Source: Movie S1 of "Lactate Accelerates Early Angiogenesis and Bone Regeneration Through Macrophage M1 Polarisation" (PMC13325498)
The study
The authors ask how lactate, a metabolite present in injured bone, acts on macrophages, and whether this matters for blood vessel growth and bone repair. They use a mouse skull defect model and cultured primary mouse bone marrow-derived macrophages (BMDMs).

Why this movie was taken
It is the live calcium imaging part of the cell culture work. BMDMs were loaded for 30 min with the calcium probe Fluo-4 AM (brighter when cytosolic calcium rises) and filmed by laser scanning confocal microscopy. In the protocol, cells were filmed for 4 min, 30 mM lactate was added, and filming went on for another 4 min. The caption gives n = 20 and t = 240 s. The single panel's printed clock runs from 0 to about 4 min 1 s over 188 frames (about 1.3 s apart on average). It is unsure whether this clip is the period before lactate, after it, or includes the addition; no label marks it. The red-to-yellow colouring is probably an intensity scale, but this is not stated. No scale bar is given.

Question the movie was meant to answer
Does the Fluo-4 signal in these macrophages change over time in relation to lactate, and if so, in which cells and how?

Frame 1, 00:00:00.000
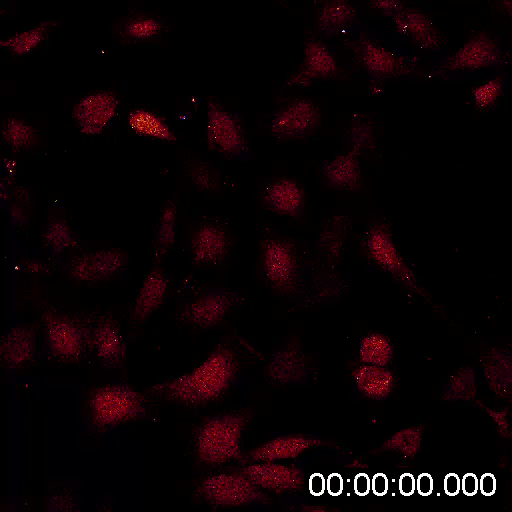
These primary bone marrow-derived macrophages hold cytosolic calcium low, near 100 nM in resting mammalian cells, by pumping it out across the plasma membrane and into the endoplasmic reticulum. A stimulus can break that balance within seconds by opening store channels such as IP3 receptors or entry channels at the surface, and the pumps then restore it. In macrophages such signals feed into migration, secretion and gene expression. The experiment asks whether lactate, which builds up in injured bone, is one of these stimuli. It could act through a surface receptor or after uptake with protons by monocarboxylate transporters, and this movie alone cannot separate those routes.

Most cells now look to be at or near rest, with dim, diffuse Fluo-4 signal filling rounded or spindle-shaped bodies, a few of them drawn out into thin processes. One tapered cell in the upper left is clearly brighter, and two closely apposed round cells, possibly recent daughters, are moderately bright. These differences may reflect higher calcium, but Fluo-4 is a single-wavelength dye, so uneven loading or cell thickness could produce them too. Only each cell's change from its own starting level will be informative, and whether lactate is already present is unknown.

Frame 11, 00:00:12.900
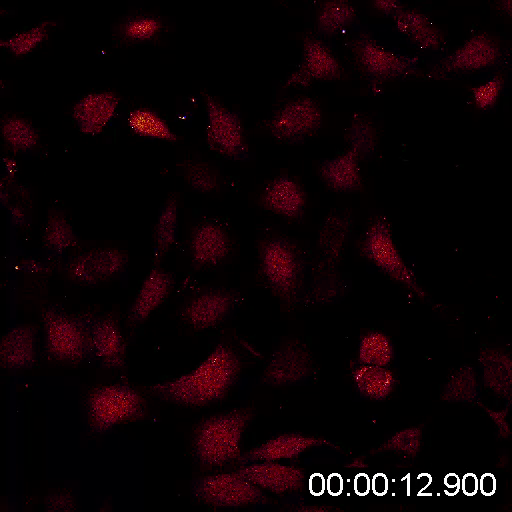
The macrophages produce no fast, all-or-none calcium transient in these 13 seconds, but they do not hold perfectly steady. Fluo-4 signal creeps up in the centre of the culture, by about a fifth in several cells, while cells near the bottom edge stay level. The oval cell above the bright tapered one gains most, about a third. Release from stores through IP3 receptors typically lifts the whole cytosol within a few seconds, so sampling every 1.3 s should have caught a large one, and no wave passes between neighbours.

A slow shared rise in calcium could do this, but the rising cells also show fuller margins, so a gradual shift of the focal plane through them explains it at least as well. The oval cell could be adding a small rise of its own. The bright tapered cell stays about equally bright, which weakens the idea that it was caught in a brief spike and leaves heavier dye loading, a compact shape or a sustained elevation. The lower cell of the round pair shows more distinct bright spots near its edge, possibly dye in organelles. The absence of large transients fits cells before lactate, but equally cells that have not yet responded or do not respond.

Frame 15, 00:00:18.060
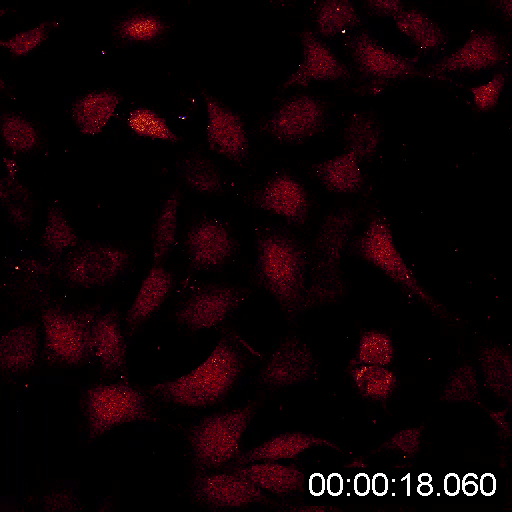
The oval cell above the tapered one brightens steadily, its Fluo-4 signal rising by about another third in these 5 seconds. That is the clearest change so far, and it could be calcium rising through entry or slow release. It does not happen alone, however. Central cells gain roughly 15%, the smaller cells at the bottom edge lose 5 to 15%, and cell margins fill out. Opposite changes in different parts of the culture, graded from one side to the other, suit a focal plane moving through a slightly tilted layer better than a common calcium response. The oval cell rises more than the others, so a contribution from calcium remains open.

The tapered cell stays near its own level, which makes a single short spike there still less likely. The lower cell of the round pair keeps its patchy bright rim in every frame. Local calcium puffs from clusters of IP3 receptors usually fade within about a second, so the patches more likely reflect dye held in organelles or uneven cytoplasm.

The spindle-shaped cell on the right shows more of its thin trailing process, again likelier focus than growth, since macrophages usually extend processes over minutes. Nothing here places the period before or after lactate.

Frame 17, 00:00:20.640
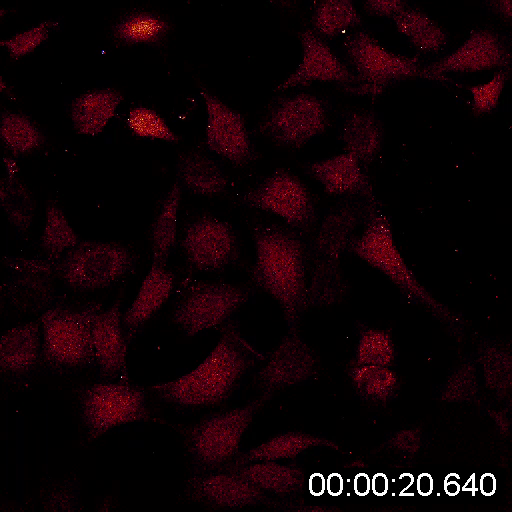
The oval macrophage above the tapered one keeps brightening quickly, its Fluo-4 signal up by about a quarter at its centre in 2.6 seconds, while its outline widens. A calcium rise could do this, but most other cells change shape on the screen at the same moment. Bodies look wider with softer interiors and neighbouring edges come closer together, mostly in the last 1.3 seconds. Actin-driven spreading usually takes minutes, so so many cells broadening at once more likely means that the focal plane moved toward their flatter, attached bases. Two faint cells support this: their centres, until now brighter than the surrounding cytoplasm, become the dimmer part, as expected when the plane passes from the dome over the nucleus down to its level.

Cells near the bottom edge instead lose about a fifth of their signal, so the shift is uneven across the culture, which points to a tilted layer. A disturbance of the dish, perhaps even fluid addition, could cause such a shift, but this one builds on a change already under way over the previous seconds, which favours drift. The oval cell's rise remains unresolved, because its widening and brightening cannot be separated here.

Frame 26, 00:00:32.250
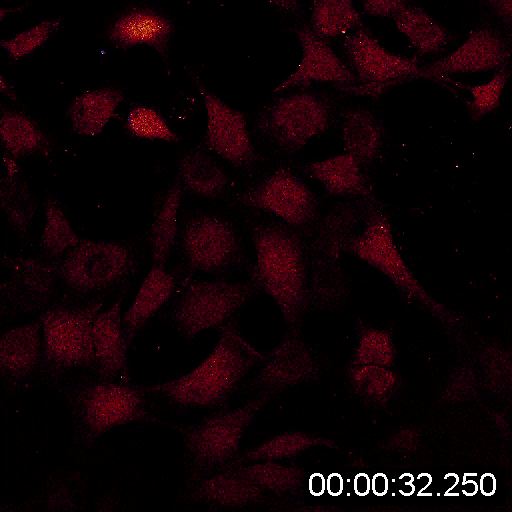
The macrophages still produce no distinct calcium transient, but their signals diverge by place. Over these 12 seconds the cells near the bottom edge and the round pair lose roughly a fifth to a third of their Fluo-4 signal, the central group stays about level, and cells toward the top edge hold or gain a little. A common fall in resting calcium or dye bleaching should not reverse sign across the culture, so a focal plane still sliding through a tilted cell layer is the better explanation. The dim centre of the ring-like cell on the left is now distinct, probably its nucleus, which fits the plane lying deeper in that cell than at the start.

The oval cell above the tapered one keeps brightening through the first half of the interval and then levels off, and its bright zone widens by close to half. It lies nearest the top edge, where focus is raising signal, but it gains more than its neighbours there. A slow, cell-specific calcium rise is therefore still possible, though its spreading blurred edge points to a tall cell entering the focal plane. Nothing here identifies a lactate response.

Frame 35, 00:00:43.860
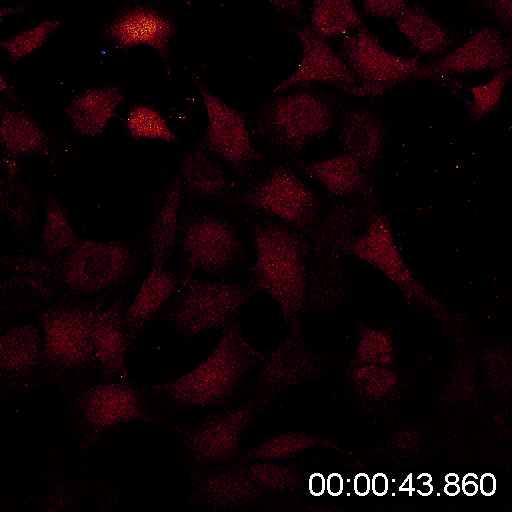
The macrophages produce no distinct Fluo-4 transient in these 12 seconds and pass no signal to a neighbour, yet the shared dimming continues and is not small. The round pair and the cells near the bottom edge lose about a quarter of their signal, the central group about a tenth, and cells toward the top edge less still. This steady gradient across the culture continues the earlier pattern and again fits focus drift in a tilted layer; bleaching may add a little, but it should not depend so strongly on where a cell lies. The lower cell of the round pair loses its patchy rim as its whole body fades, which favours uneven dye seen at a changing height.

The oval cell above the tapered one stays bright at its centre, and its bright zone broadens by about a fifth. It has now held this level for over 15 seconds without a clear peak or decay, so a brief release from stores is unlikely; a sustained elevation, heavier dye loading or a taller body all remain possible. If lactate is already present, it has not triggered a synchronous calcium surge during this interval.

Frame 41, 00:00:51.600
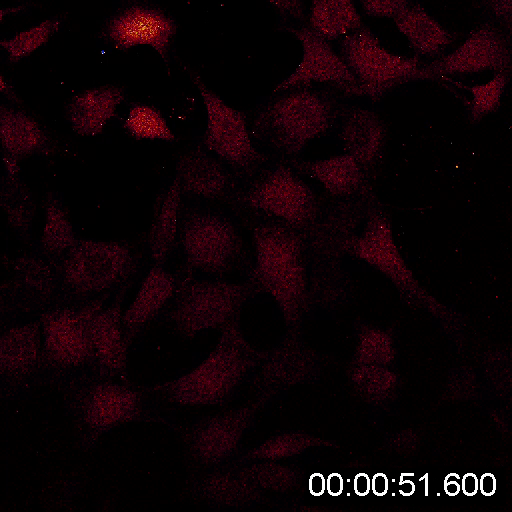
The spindle-shaped macrophage near the bottom edge begins to part from its neighbours: its Fluo-4 signal stays level over these 8 seconds while the three cells beside it lose about a quarter. Because focus drift is taking signal away from that part of the culture, holding steady means that this cell is probably gaining calcium, or at least resisting the loss in some way of its own. It is too early to call a transient, since its absolute signal has not risen.

Most other cells dim further, with the round pair losing about a fifth and the central group about a tenth. The tapered cell slips only slightly. Losses that differ by position, shared by cells of different starting brightness, fit a moving focal plane better than many cells independently extruding calcium, though a small common fall cannot be excluded.

The oval cell stays brightest, with no clear peak and decay of its own, so a stable cell difference, in dye, thickness or resting calcium, is now likelier than an evolving response. No wave starts or spreads, and no lactate effect is identifiable.

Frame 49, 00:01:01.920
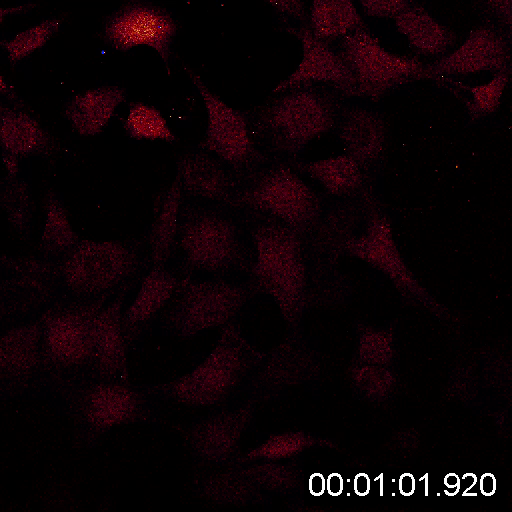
One macrophage now departs from the shared pattern: the small spindle-shaped cell near the bottom edge raises its Fluo-4 signal by about a third over these 10 seconds, while the three cells lying against it lose about a fifth. Its signal rises along most of its body and stays raised at the end, so this is probably a cell-specific calcium increase. Focus is a poor explanation, because the shift that dims its immediate neighbours should be dimming it too. Its thin ends remain faint and its outline does not move.

The climb takes many frames. That looks less like an abrupt, large release from stores than a sustained shift in balance, with more entry or leak than the pumps remove; a later decay would strengthen the case.

No neighbour follows it, so there is no sign of a signal spreading between cells. The oval and tapered cells remain bright without a clear transient. One isolated rise could be spontaneous and does not show that lactate is present.

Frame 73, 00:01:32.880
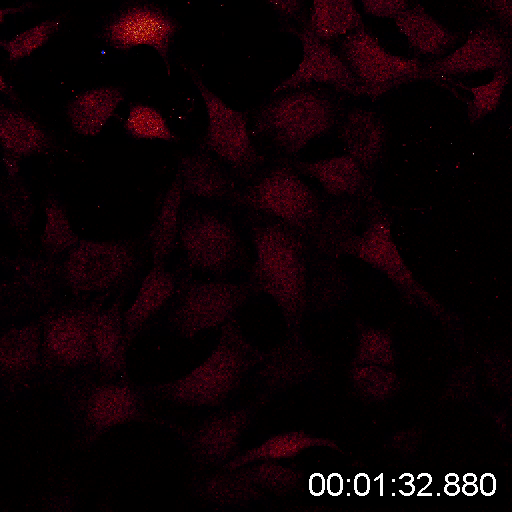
The spindle-shaped macrophage near the bottom edge keeps its calcium elevation for another 31 seconds. Its Fluo-4 signal finishes its relative climb in the first five seconds or so, then stays at more than twice its starting level relative to the cells beside it. It brightens further late in the interval, but so do those neighbours, so that part is probably focus returning. A plateau of this length outlasts a single store release, which pumps usually clear within tens of seconds, and suggests continued entry or release that balances pumping. Its thin processes become easier to see as well.

Most other cells reach a minimum about 10 seconds into the interval and then recover together, with crisper borders, and none peaks and decays on its own. Because the signal comes back, the earlier shared dimming was mostly focus rather than bleaching. No neighbour joins the spindle-shaped cell.

If lactate is present, it is not causing a large, synchronous release here. This would not exclude lactate signalling: in fat cells its receptor GPR81 (HCAR1) lowers cAMP through Gi (PMC5953330), which need not raise calcium, and some lactate effects in bone marrow-derived macrophages do not need that receptor (PMC5112849).

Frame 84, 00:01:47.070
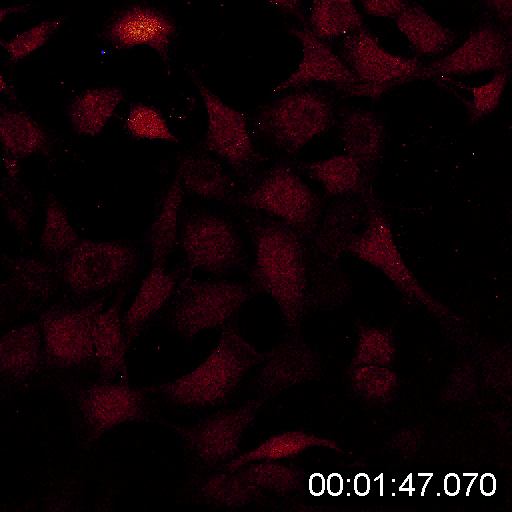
The spindle-shaped macrophage near the bottom edge remains in its raised calcium state. Its Fluo-4 signal gains about a quarter over these 14 seconds, but the cells beside it gain at least as much, so its advantage over them is steady or slightly shrinking. It has now stayed raised for about 45 seconds without a clear decay, so a brief store release is unlikely and some continued input of calcium is probable.

The other macrophages brighten together, by about a third in the round pair, about a fifth in the central group and less than a tenth toward the top edge, while borders become crisper and the ring-like cell's dim centre, probably its nucleus, becomes distinct. A gain that depends on position and comes with sharper cells suits a focal plane settling back through a tilted layer better than a coordinated calcium rise. The boundary within the round pair sharpens too. A small calcium rise shared by the two cells is possible, but nothing sets them apart from others at the same level in the field.

No cell's signal peaks and decays on its own, nothing spreads between neighbours, and no lactate response can be identified.

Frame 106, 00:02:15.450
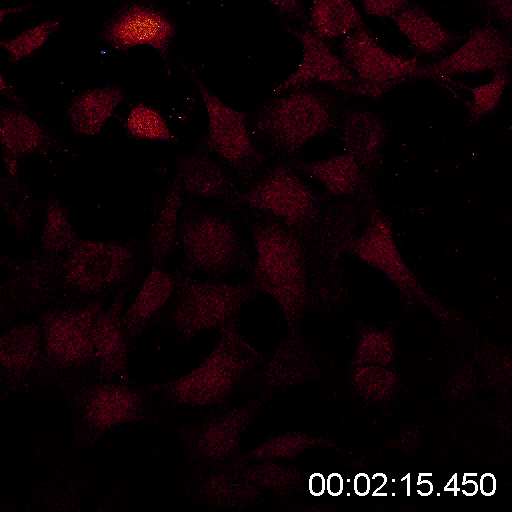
The spindle-shaped macrophage near the bottom edge ends its calcium elevation. It holds its Fluo-4 signal until about 1 min 56 s, then loses it along the whole body within roughly 15 to 20 seconds, ending close to its dim neighbours. Its outline stays in place and nearby cells dim about half as much, so focus drift or bleaching alone explains this poorly. Rise, a plateau of nearly a minute and decay together make a slow, single-cell calcium transient, about 70 seconds wide at half its height.

Such a plateau probably needs continued calcium entry or release, with the signal falling once that input drops below pumping by the plasma membrane and endoplasmic reticulum. Dye loss could mimic the decay but not the preceding rise.

The oval and tapered cells stay bright. The round pair and central group brighten until about 1 min 52 s and then dim, a shared change that fits focus. In the last part of the interval the tapered cell's pointed end begins to fade relative to its body, perhaps the start of tail retraction. No neighbour joins the transient, so it may be spontaneous and cannot be assigned to lactate.

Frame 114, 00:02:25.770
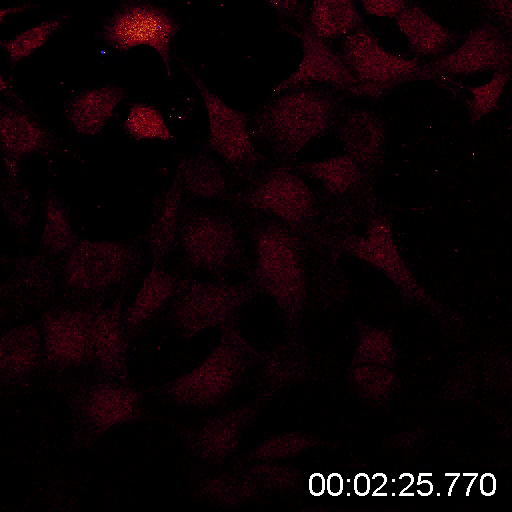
The macrophages show no new calcium transient. Fluo-4 signal instead slips lower in many cells over these 10 seconds, by about a fifth in the round pair and less than a tenth toward the top edge, with frame-to-frame flicker on top. A common fall in resting calcium would require pumping to exceed entry and leak in many cells at once, and should not depend on position. A focus change explains it more simply: central borders soften and the ring-like cell's dim centre blurs, while the thin process below the oval cell becomes clearer. Bleaching may add a little.

The spindle-shaped cell near the bottom edge dims only in step with its neighbours, without a second rise, as expected now that its elevation has ended.

The tapered cell, in contrast, changes shape: its pointed end keeps losing signal relative to its body and becomes shorter. The cell is probably withdrawing a tail, which in macrophages depends on myosin contraction and loss of adhesion. Its body does not brighten, so no calcium rise accompanies this. If lactate is present, it causes no visible surge here.

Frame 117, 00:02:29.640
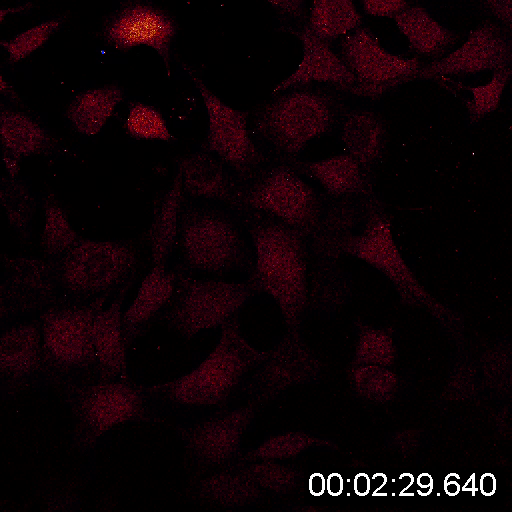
The macrophages regain most of the Fluo-4 signal they had just lost, with no cell producing a distinct calcium transient. Over these 4 seconds many cells brighten together: the central group, the tapered cell, the round pair and the spindle-shaped cell on the right. The gain is about a quarter in the round pair but under a tenth toward the top edge. A shared calcium rise should brighten cytosol without redrawing the cells, yet borders sharpen and the cell-free gaps stand out more cleanly. The focal plane returning to the cell bodies is therefore likelier, though a small common rise could be hidden within it.

This recovery also shows that the preceding dip was mostly not bleaching, which would not reverse. The spindle-shaped cell near the bottom edge brightens only as much as the cells beside it. A focus change of this kind therefore moves all of them together, which is not what happened during its slow transient, when it alone rose. The oval cell stays bright without a peak. A lactate response still cannot be identified.

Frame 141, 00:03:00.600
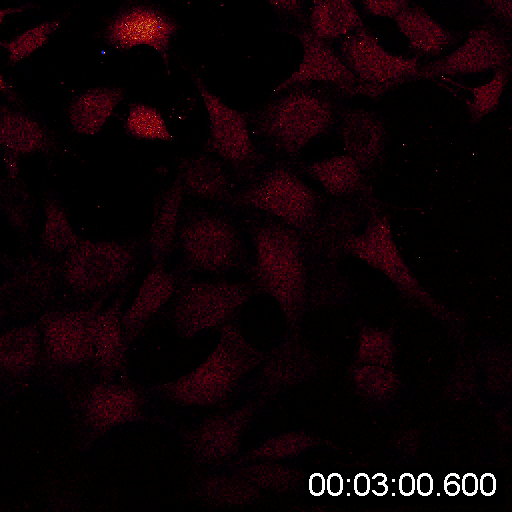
The macrophages keep calcium near their individual set points through these 31 seconds: no cell shows a rise and decay of its own in Fluo-4 signal, and no wave spreads to a neighbour. Signal in the central cells, the round pair and the spindle-shaped cell on the right climbs until about 2 min 45 s and slips back by the end, more strongly toward the bottom edge than the top. This repeats the graded, reversible pattern already seen, so focus drift remains likelier than many cells changing calcium together.

The spindle-shaped cell near the bottom edge follows its neighbours and makes no second rise. Its slow transient therefore stays a single event, with no sign of repeated oscillation in the 45 seconds since it ended. The oval and tapered cells remain the brightest, without a peak. After three minutes, lasting differences in dye load, thickness or resting calcium explain them better than a developing response. The tapered cell's pointed end stays shortened.

If lactate is present, these cells are not answering with a large or synchronous calcium release.

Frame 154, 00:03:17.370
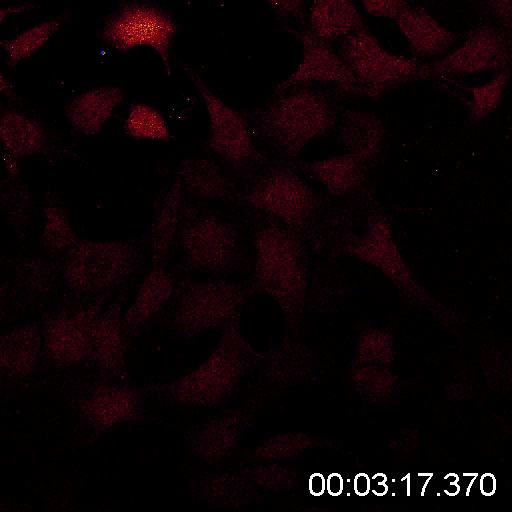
The macrophages show no calcium transient, but Fluo-4 signal falls gradually over these 17 seconds through the central group, the round pair, the spindle-shaped cell on the right and, slightly, the tapered cell. No cell leads and no front crosses the culture, so nothing suggests signalling from one cell to the next. A modest shared fall in calcium would need pumping to outrun entry and leak in many cells at once.

Focus probably contributes again: the long-tailed cell beside the central group reveals a faint ring inside its body, perhaps around its nucleus, and the thin process below the oval cell becomes clearer. Bleaching may add to it, although the oval cell keeps its brightness. If lactate is present, its uptake with protons could also acidify the cytosol and weaken calcium binding by Fluo-4, but that is a guess. Only a later recovery would separate a reversible cause from bleaching.

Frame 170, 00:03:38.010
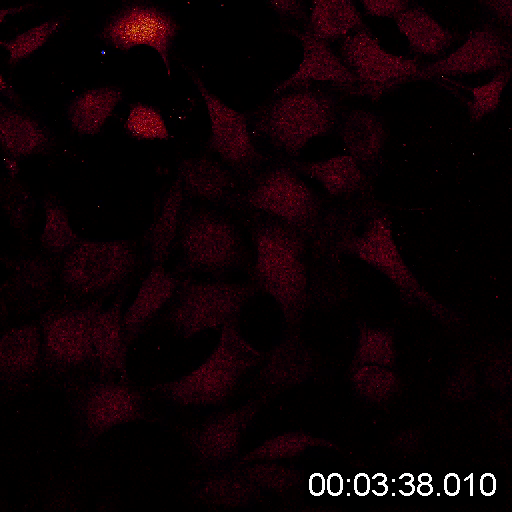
The macrophages regain the Fluo-4 signal they had been losing, with no distinct calcium transient in any cell. After staying low until about 3 min 28 s, the central group, the round pair and the spindle-shaped cell on the right brighten together over the last 10 seconds. No cell leads, and their borders, the cell-free gaps and the seam within the round pair sharpen as the signal returns. Focal drift back into the cell bodies is therefore likelier than synchronized calcium entry, though a small shared rise could be hidden in it.

This is the recovery that bleaching could not produce, so the preceding dip was mostly reversible; my guess about acidification gains no support, because pH would not sharpen cell edges. The spindle-shaped cell near the bottom edge brightens too, but only in step with the cells beside it. The oval cell brightens at its centre as its blurred zone tightens, which suggests that it is also affected by focus.

The tapered cell's pointed end keeps fading relative to its body even as focus returns. Tail retraction therefore looks real rather than a matter of focus. No lactate response is identifiable.

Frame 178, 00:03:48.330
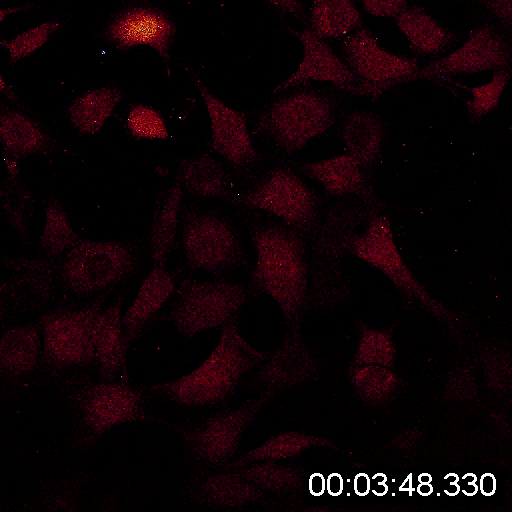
The macrophages still show no distinct calcium transient, although the round pair and the cells near the bottom edge gain about a third or more in Fluo-4 signal over these 10 seconds, the central group about a fifth, and cells toward the top edge only a few percent. No cell leads and nothing spreads between neighbours. The ring-like cell's dim centre becomes distinct, as do similar dim centres in two other faint cells. These are probably nuclei or large organelles holding less dye signal than the cytoplasm around them. Their appearance together, with a gain graded by position, fits focus still settling into the cell bodies of a tilted layer, though a small shared calcium rise could lie beneath it.

The oval cell remains brightest but keeps a blurred edge while its neighbours sharpen, so it probably sits higher or is more rounded; its raised signal need not mean raised calcium. The spindle-shaped cell near the bottom edge stays visible without a separate rise. No lactate response is identifiable.

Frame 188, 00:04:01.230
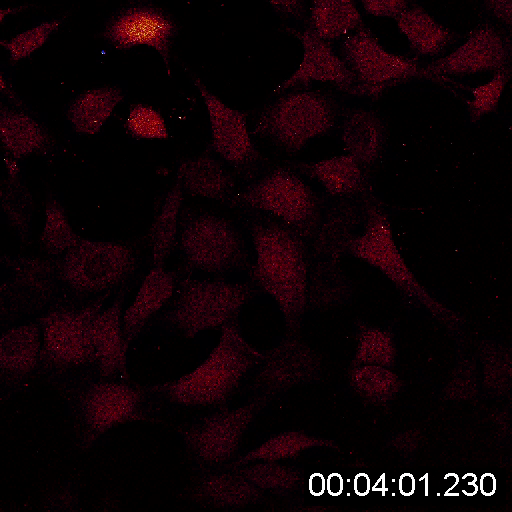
The macrophages end the clip with no distinct Fluo-4 transient under way and no spread between neighbours. Over these 13 seconds most cells change by less than a tenth: the central group and the round pair hold, and the ring-like cell's dim centre blurs slightly. This still suits a small focus change. A small cell at the upper right of the central group shows a brighter patch in the last frame only, too brief and too noisy to call local release. The tapered cell has lost most of its pointed tip, with no rise in its body signal.

Across four minutes, one cell stands out: the spindle-shaped macrophage near the bottom edge, whose slow elevation rose, held and fell while the cells against it did not follow. It also shows that this recording can reveal a calcium change of that size in one cell. The other macrophages in view therefore probably had no comparable transient, although smaller changes could be hidden beneath the shared drift.

One active cell among many quiet ones would fit a baseline with spontaneous activity before lactate, or lactate acting without a large calcium release. The matching recording and a vehicle control would help decide.

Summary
Resting macrophages keep cytosolic calcium low by balancing leak and entry against pumping out of the cell and into the endoplasmic reticulum; opening store or surface channels can raise it within seconds. Here most cells show no Fluo-4 transient of their own in four minutes, with no synchronous surge and no wave between neighbours. From about 0:10 to 0:30 many cells seemed to broaden; central and upper cells brightened while lower ones dimmed. Afterwards the culture dimmed and recovered together several times, with low points near 1:10, 2:25 and 3:25. These swings were about twofold near the bottom edge but only about a fifth near the top, and came with changes in border sharpness, so they fit a focal plane drifting through a tilted layer better than common calcium changes.

The spindle-shaped cell near the bottom edge was the exception. It brightened from about 0:52 while the cells against it dimmed, reached more than twice its starting level relative to them by about 1:06, held until about 1:56 and fell by about 2:13. At 1:47 and 4:01 its neighbours are similarly bright, while this cell is about 70% brighter at 1:47. A slow, single-cell calcium transient is therefore very likely.

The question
The movie answers this partly for change over time, and not at all for lactate. Most macrophages show no Fluo-4 change that can be separated from focus. One spindle-shaped cell has a slow rise and fall, seen by comparing 0:44, 1:06, 1:47 and 2:15. The oval cell's increase, more than twofold at its centre between 0:00 and 0:26, coincides with the focus shift and with a widening of its blurred outline, so it is uncertain. No frame marks lactate addition. The early shift built up over many seconds, which favours drift over a sudden disturbance and does not identify an addition. If this is baseline, it shows mostly quiet cells with one spontaneous event; if lactate is present, it causes no large, shared calcium release here. The paired recording, per-cell traces and a vehicle control are needed.

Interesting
1. The spindle-shaped cell's elevation lasts about 70 seconds at half its height and stays within that cell. It could reflect sustained calcium entry during local adhesion or spontaneous signalling. I am fairly sure that it is real, and unsure of its cause. A ratiometric dye with z-stacks, then calcium-free medium or store-operated entry blockers, would test this.

2. The bright tapered cell keeps its pointed end until about 2:00, then loses it gradually until 4:01, through cycles of worse and better focus. It is probably retracting a tail. Its body signal does not rise beforehand or meanwhile, so a link to calcium has no support here beyond that cell's steady brightness. I have moderate confidence in the retraction. Membrane labelling in three dimensions, with myosin inhibition or calcium chelation, would test both.

3. The oval cell goes from moderate signal at 0:00 to the brightest by about 0:26 without decaying. It could be a rounded cell brought into focus, a dye-rich cell, or a stressed cell with raised calcium. Focus with height or dye load seems likeliest, because later its centre dims and its outline widens whenever the culture loses focus, but it brightened more than cells near it. A ratiometric dye, a viability stain and ionophore calibration would separate these.

